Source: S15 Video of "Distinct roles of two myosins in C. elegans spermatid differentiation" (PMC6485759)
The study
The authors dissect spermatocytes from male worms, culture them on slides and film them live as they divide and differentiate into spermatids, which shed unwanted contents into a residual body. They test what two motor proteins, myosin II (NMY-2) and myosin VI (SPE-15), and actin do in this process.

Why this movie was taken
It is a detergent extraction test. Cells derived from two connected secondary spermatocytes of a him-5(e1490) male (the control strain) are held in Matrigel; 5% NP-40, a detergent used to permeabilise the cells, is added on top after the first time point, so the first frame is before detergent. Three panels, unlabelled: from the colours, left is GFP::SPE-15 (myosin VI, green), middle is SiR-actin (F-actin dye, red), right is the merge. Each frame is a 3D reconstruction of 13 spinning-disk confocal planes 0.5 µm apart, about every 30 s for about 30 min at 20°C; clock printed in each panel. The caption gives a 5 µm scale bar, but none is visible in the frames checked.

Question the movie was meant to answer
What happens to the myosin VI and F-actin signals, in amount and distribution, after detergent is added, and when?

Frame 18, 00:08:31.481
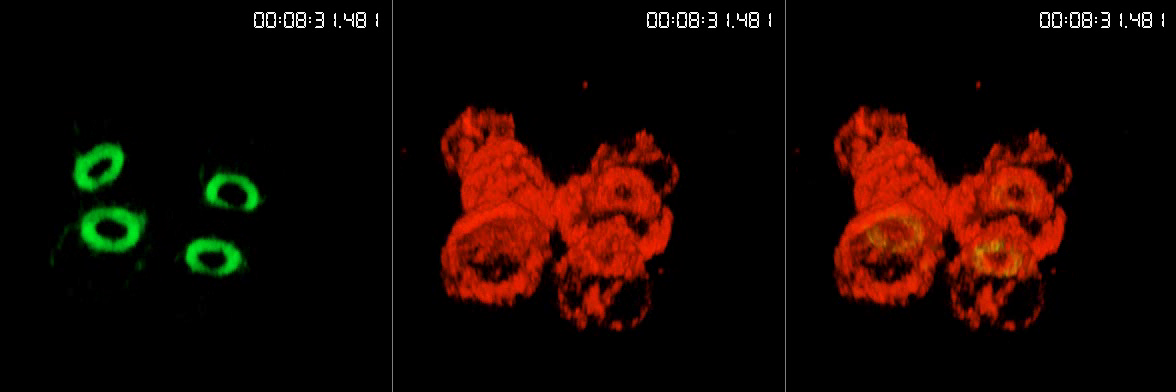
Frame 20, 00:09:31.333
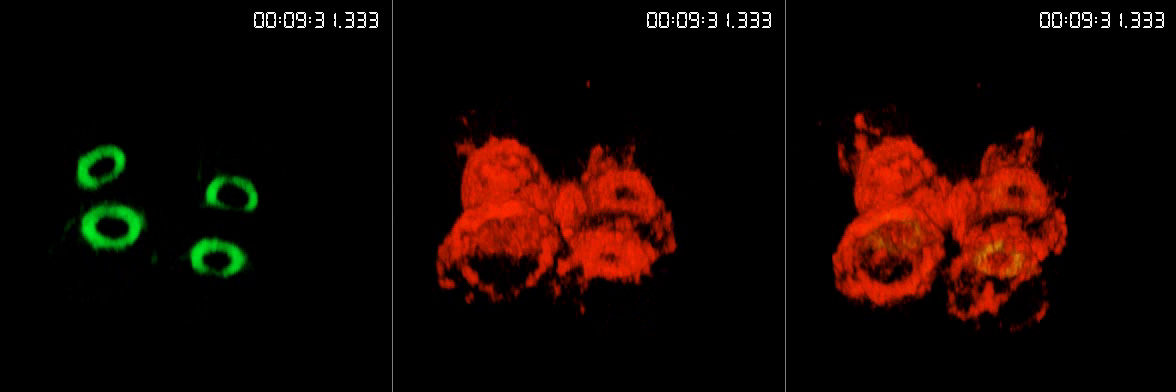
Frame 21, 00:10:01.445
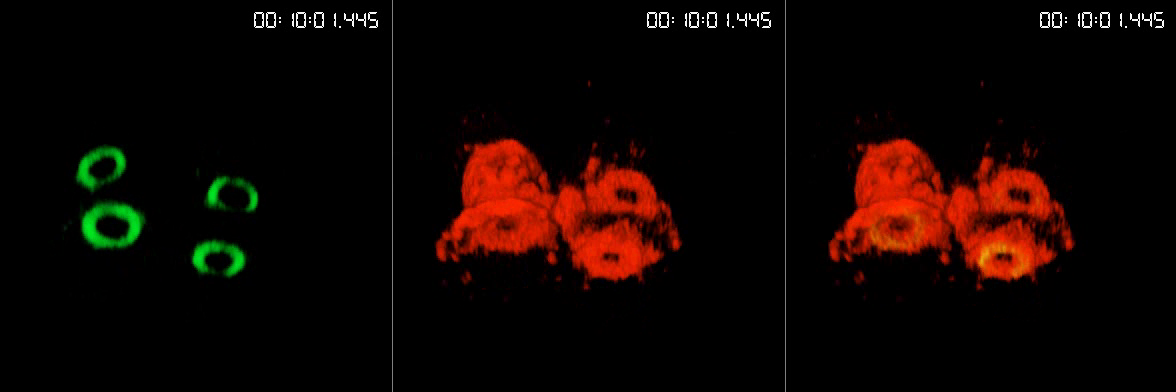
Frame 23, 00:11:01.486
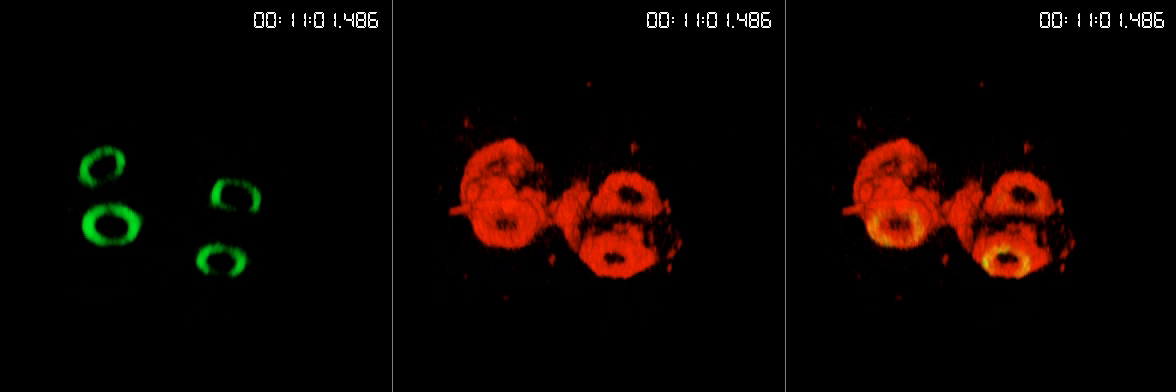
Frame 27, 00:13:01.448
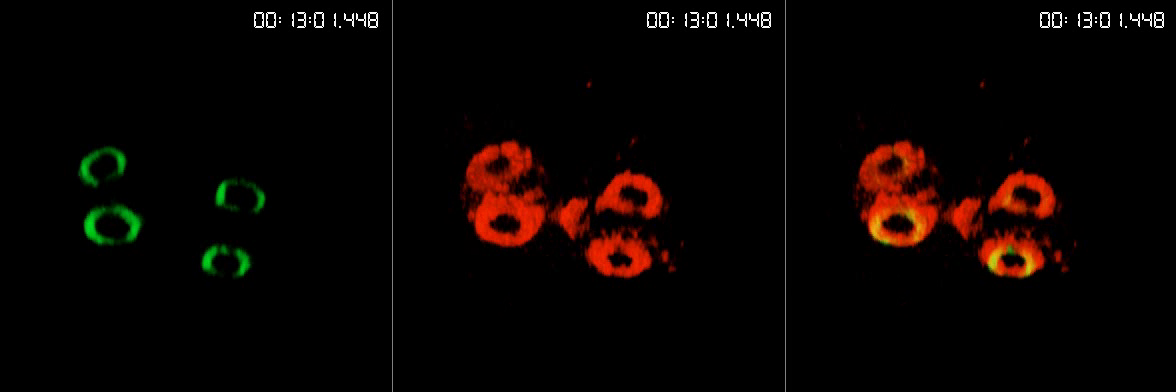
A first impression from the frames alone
F-actin at the necks resists detergent much longer than other actin, exposing four collars that match the myosin VI rings. Seen: shells fragment first, residual bodies erode next, and four actin collars with dark centres stand out by 12:00-13:00 at the SPE-15 rings. Inference: neck filaments are probably crosslinked or bundled differently, forming a structural ring that is hard to see in intact cells because residual-body actin covers it. Greater local filament amount alone could also delay disappearance.

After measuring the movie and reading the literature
Neck actin rings outlast other actin in detergent
In one detergent-treated preparation of worm sperm-forming cells, actin at all four necks between sperm and residual bodies lasted several minutes longer than equally bright actin elsewhere, which the source paper already reports in words.

What could not be tested comes first. There is one detergent movie of one preparation, available only as opacity-rendered frames. Raw-stack loss rates, spe-15 mutants, crosslinker depletion and electron microscopy, which the interpretation needs, are out of reach.

Worm spermatids bud from a residual body through necks that carry a ring of myosin VI (SPE-15) and actin. The reader saw neck actin outlast other actin in detergent. That is real. Shells are nearly gone by 10.5 min, residual bodies reach 10% at 19-21 min, the bridge at 17.5 and the necks at about 26.5.

The obvious objection is that necks start brighter. Comparing equally bright pixels (bin 180-205), with necks defined by early SPE-15 so that survivors are not selected, the four necks halve at 15.5-19.5 min, the two residual bodies at 12.5-13.0 and the bridge at 13.0. The order holds in every mask and bin tried. My first estimate, 21.5 min, was inflated by defining necks from late SPE-15.

Some measurements go the other way. Necks begin to fall later (13.5-17.0 against 9.5-11.5 min), so delayed detergent access may contribute; slopes at 20-29 min overlap; one neck falls nearly as fast as the bridge (4.5 against 4.0 min); and the bridge's brightest spot matches the necks until about 15 min. Still, after its own onset, every neck falls more slowly than either residual body.

The collars are unlikely to be folded debris: green rings keep their radius, red registers increasingly on them, and the authors' 2D planes show outlines breaking into spots. Bleaching should not spare one site, and untreated SiR-actin does not fade in S4.

Slower loss is what is seen. Bundling, crosslinking or stabilisation by myosin VI is inference: NMY-2 also appears at neck edges, and Drosophila data argue against simple crosslinking by myosin VI. That intact cells hide the ring is overstated, since neck enrichment is shown in Fig 4C and S6.

It is not new. The paper states that residual-body subcortical actin 'disappeared much faster than the SPE-15/F-actin ring' and calls the ring detergent-resistant, prints this movie as Fig 5E, and models SPE-15 on antiparallel actin. What remains is half-times, brightness matching and one bridge, which is too little to separate neck-specific resistance from access or amount. This is an ordinary confirmation of the authors' conclusion.

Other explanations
1. Later detergent access or slower escape at the junction: about 30% as a contributor. For: necks begin to fall later, 13.5-17.0 against 9.5-11.5 min. Against: neck green is already falling at 8-13 min, and after its own onset each neck still falls more slowly than either RB.
2. More actin at the start, hidden by display compression: about 15%. For: opacity rendering; the bridge core holds to about 15 min although the bridge carries little SPE-15 then, as expected of a thick deposit. Against: the difference survives brightness matching. Raw stacks are needed.
3. Bleaching or SiR dye loss: below 5% as cause of the difference. For: may add to the general decline. Against: should not spare one site; SiR-actin does not fade in S4 (sum above threshold 619 to 3424), at other settings and with growing actin.
4. Ring-selective stabilisation by SiR-actin, a jasplakinolide derivative (established knowledge): untested.
5. Folded debris or rendering: about 3%. Against: stable radius, registration on SPE-15, 2D row.
6. Stabilisation by myosin II or another ring protein: open. NMY-2 is seen at neck edges in S14 frame 60.

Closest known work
Nearest: PMC6485759 (source; opened): same movie, finding and reading. Left as new: only half-times, brightness matching and the bridge measurement.
PMC8021524 (review; passages opened): restates the actin-SPE-15 ring in cytokinesis; no detergent kinetics in the passages returned.
PMC3154908 (passages opened): myosin VI and stable actin cones in Drosophila; argues against simple crosslinking or pointed-end protection by myosin VI, favours tethering. Different structure and species.
PMC5077295 and PMC9618044 (abstracts only): isolated cytokinetic rings; not opened.

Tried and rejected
Moving green masks gave overlapping early loss rates; the neck mask shrinks as green fades and the left RB region includes collar flank. Late-green fixed masks favour surviving necks; early-green masks cut neck half-times by 2-7 min in the 180-205 bin but keep the order. An earlier claim that necks last about twice as long was dropped for this reason. No near-zero frame differences that would mark repeats, and negligible clipping. S8 and S14 served only for intact geometry.

